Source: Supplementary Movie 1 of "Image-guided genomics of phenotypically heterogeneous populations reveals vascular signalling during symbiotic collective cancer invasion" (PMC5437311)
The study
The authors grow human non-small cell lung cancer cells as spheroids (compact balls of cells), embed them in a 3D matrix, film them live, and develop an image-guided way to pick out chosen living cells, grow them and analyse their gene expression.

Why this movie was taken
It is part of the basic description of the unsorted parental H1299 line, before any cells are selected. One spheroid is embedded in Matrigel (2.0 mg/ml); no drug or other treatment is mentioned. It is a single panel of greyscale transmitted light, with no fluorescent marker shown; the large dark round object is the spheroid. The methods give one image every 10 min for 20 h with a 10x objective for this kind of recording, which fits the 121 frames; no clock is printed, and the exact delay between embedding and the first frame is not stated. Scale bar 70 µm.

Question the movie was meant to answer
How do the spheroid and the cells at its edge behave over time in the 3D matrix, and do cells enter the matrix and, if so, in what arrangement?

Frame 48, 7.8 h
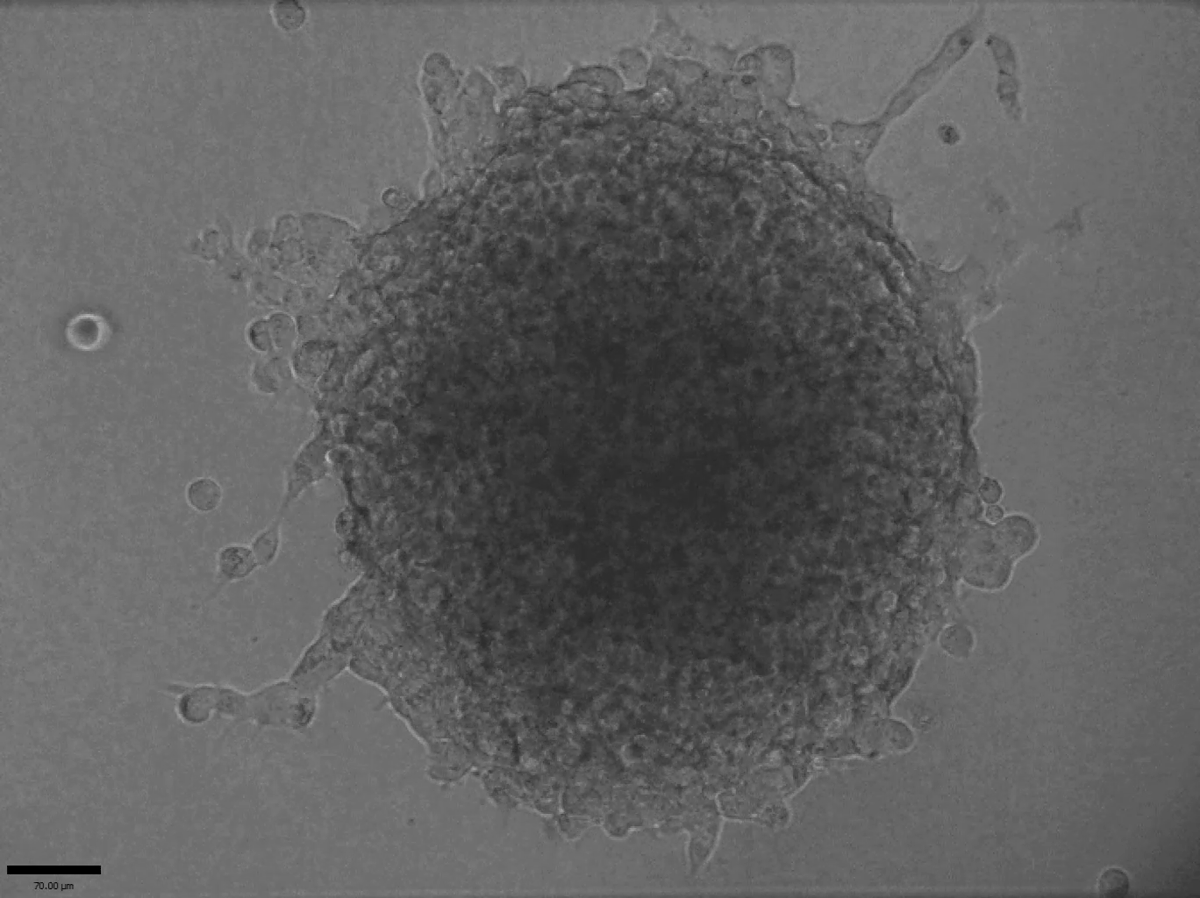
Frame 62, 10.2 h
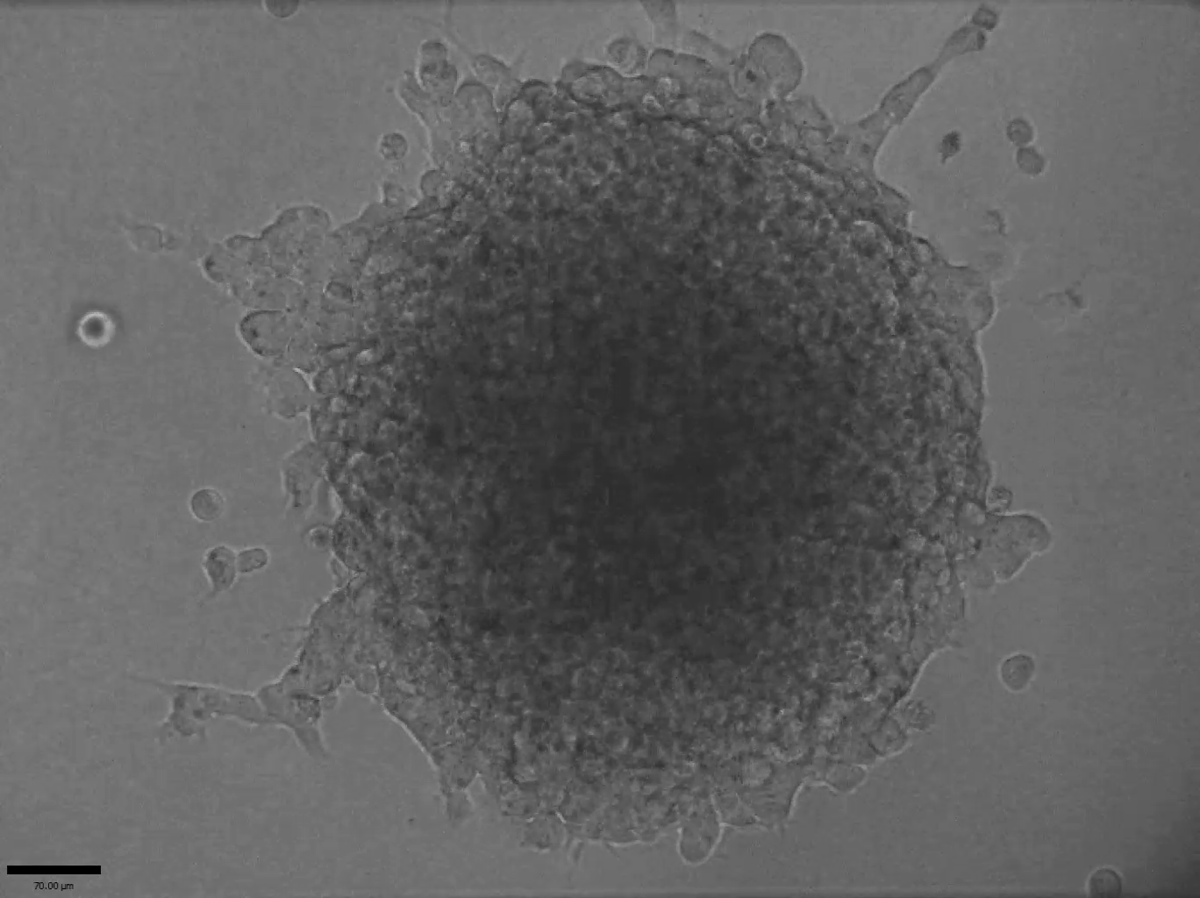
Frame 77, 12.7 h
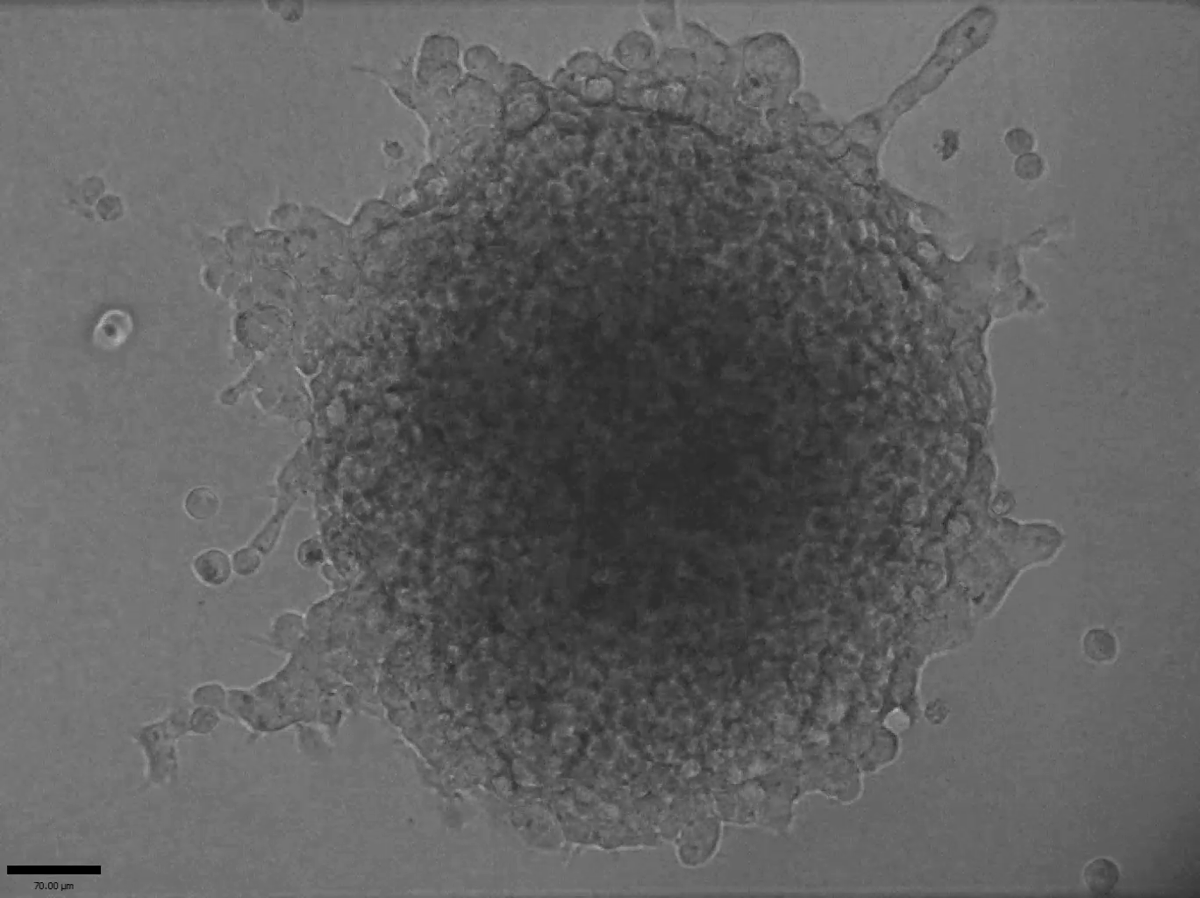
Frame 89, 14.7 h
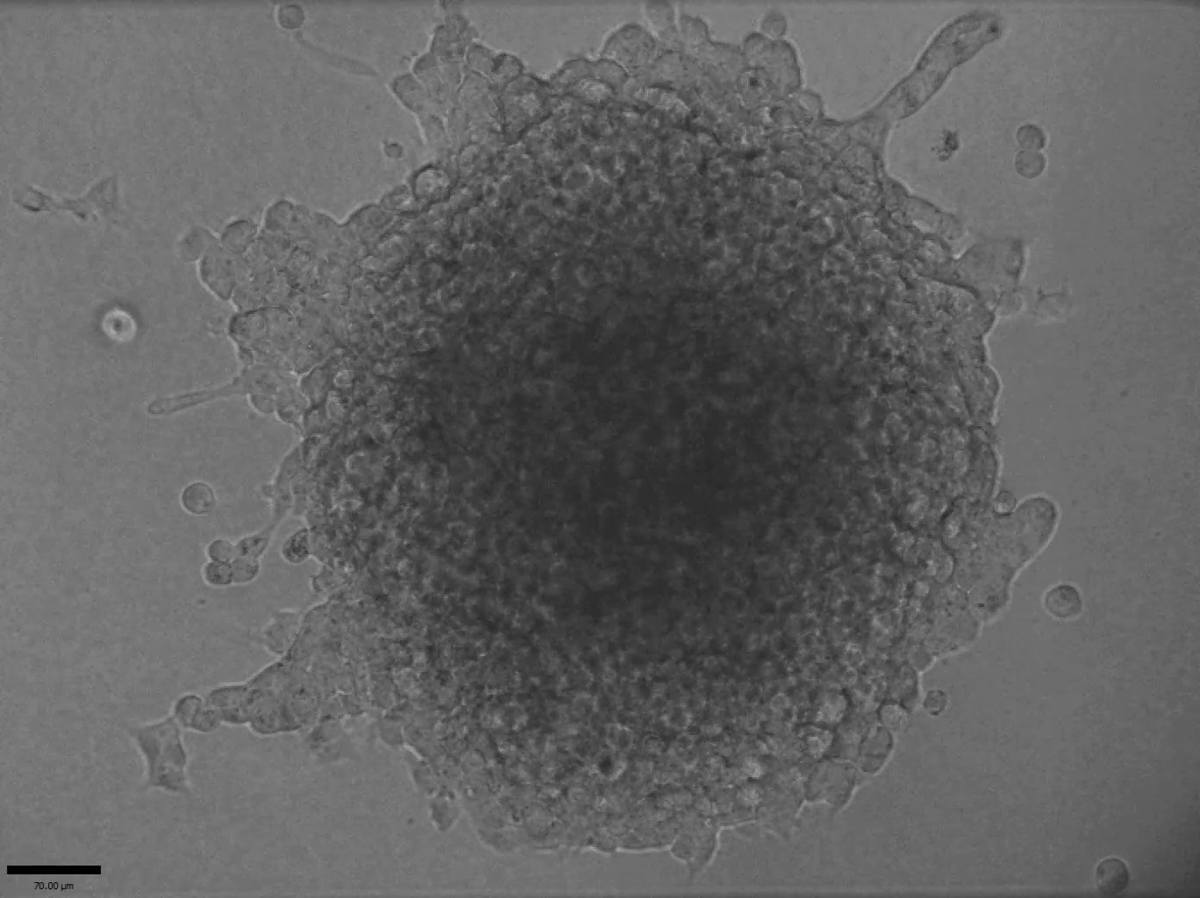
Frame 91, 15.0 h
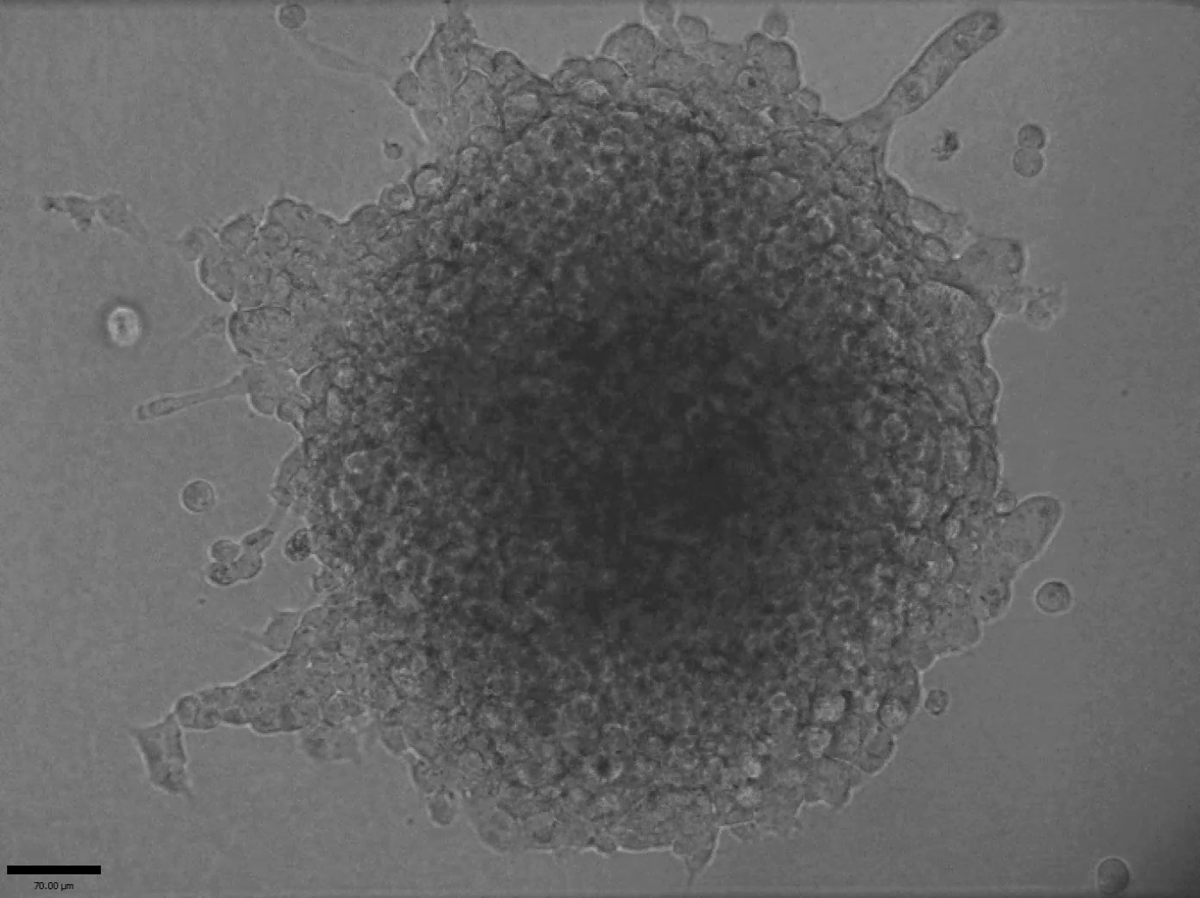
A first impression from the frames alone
A detached rounded cell makes a smooth U-turn and comes back to a lobe other than its exit point. The cell leaves the rim at about 8 h, moves outward until about 12.7 h, then curves and returns until it touches the right-flank lobe near 15.7 h. It stays largely rounded and follows an arc rather than a jittery path, which is unlike a simple random walk. The right-shoulder cell was also read as returning. Attraction to the mass, a matrix stiffness or strain gradient, a hidden tether, or chance could each explain this. Homing is inference from one or two cells, but it would make detachment a round trip.

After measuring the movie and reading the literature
A wandering cell returns to its parent lobe
One round lung cancer cell broke away from a lobe on the edge of a cell ball, moved out to about 70 µm from it, turned round and rejoined the same lobe; the paper already reports returns of its leader cells, and whether this cell was drawn back or met the lobe by chance is untested.

What cannot be settled comes first: with one clean track and no depth, no test here can show whether this cell was guided back.

Cells that leave a tumour spheroid are usually pictured as leaving for good. Here one cell makes a round trip. From about 4 h it hangs from the lower side of the right-flank lobe, is joined to it by a bridge at 6.7 h, and separates at about 7 h. It rests against the rim just below, moves outward, and loses its last visible link at 9.5-10 h. It is farthest from the mass, 72 µm from its centre to the edge, at 12.2 h, turns through about 150 degrees at 24 µm/h and touches the lobe at about 15.6 h. The U-turn is real, but the first reader was wrong that it returns to a different lobe: it returns to the lobe it came from. It then partly merges, bulges out, rounds up and divides at about 18 h.

The movement belongs to the cell. Settled round cells nearby stay almost still, and lobe growth alone would have closed only about 6 of the 72 µm. No thread is visible during the return, although the same filter shows another cell's thin tail.

Does it home? By eye, 3 of 8 detached cells or groups rejoin and 5 do not. An unguided persistent walker with this speed, started at separation beside the real growing outline, touches again in about 30% of runs at the measured persistence. Evidence the other way is reported too: from the farthest point only 4-5% return in time, although that point was chosen because the cell turned there; heading correlation turns strongly negative; and the return run points at the nearest edge. Chance is favoured modestly, and attraction remains possible.

The U-turn is seen in 0 of 3 other movies opened. Chains reach detached cells in two, and no detached cell was seen in the follower movie.

The source paper already makes the main point: detached leader cells attempt to return to the chain, with three tracks plotted, one a loop of about 80 µm. I did not find this rounded lobe cell described there. In another line, blebbing cells leaving spheroids moved inward about as much as outward, which supports the plain reading.

What is left as new is one example with another cell shape and starting place, plus one division after return. The next step is to track many shed cells in 3D and test whether their turns favour the mass.

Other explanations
1. Attraction to the mass (secreted cue, or the leader-cell return the paper describes): about 35%. For: the items listed against chance above. Against: 5 of 8 detached cells or groups do not rejoin, and the top-right pair travels inward then stops; only one clean track; a straight inward run is expected of any persistent cell once it has turned.
2. Hidden tether: about 5%. For: a thin link until about f58. Against: none seen in the frames checked from f61 on, with the shoulder cell's tail as a positive control in the same filter; it returns along an arc, not back along its exit path. A thinner tether is not excluded.
3. Gel strain or stiffness gradient: about 4%. For: an invading mass can deform gel. Against: nearby cells stay almost still; no beads here, so local gradients are untested.
4. Drift, flow or lobe growth alone: under 2%.

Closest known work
Nearest: PMC5437311 (source, opened): same line, gel and kind of event, a detached cell looping back over tens of µm. It differs in that the paper's cells are chain leaders, while this one is rounded and comes from a broad lobe. Left as new: one example with another shape and origin, and one division after return.
PMC12369984 (opened, passages): MDA-MB-231 cells leaving spheroids in collagen behave as a random walk; blebbing cells make nearly equal outward and inward moves. Differs in line and gel; no rejoining in the passages read.
PMC9343607 (opened, searched for return, rejoin, detach, re-enter; no match): not a match.
PMC6109049 (abstract opening only): H1299 in collagen, individual versus collective invasion.
PMC4930173 and PMC4152153 (abstracts only): co-attraction models, not tumour spheroids.

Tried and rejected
Drift: rejected with settled round cells. Lobe growth as cause of contact: rejected by freezing cell or mass. Tether after separation: none seen, with a positive control. Foreign lobe: rejected by tracing back to f25. Gap values at f44-59 not used, because the cell still touches or links to the rim; contact was not dated from gap values because of the 17 µm floor. The ring-shaped cell was not used as a drift reference because it moves and is out of focus. Not run: a turning-bias test over many cells (too few clean tracks) and a 3D simulation (no depth data).

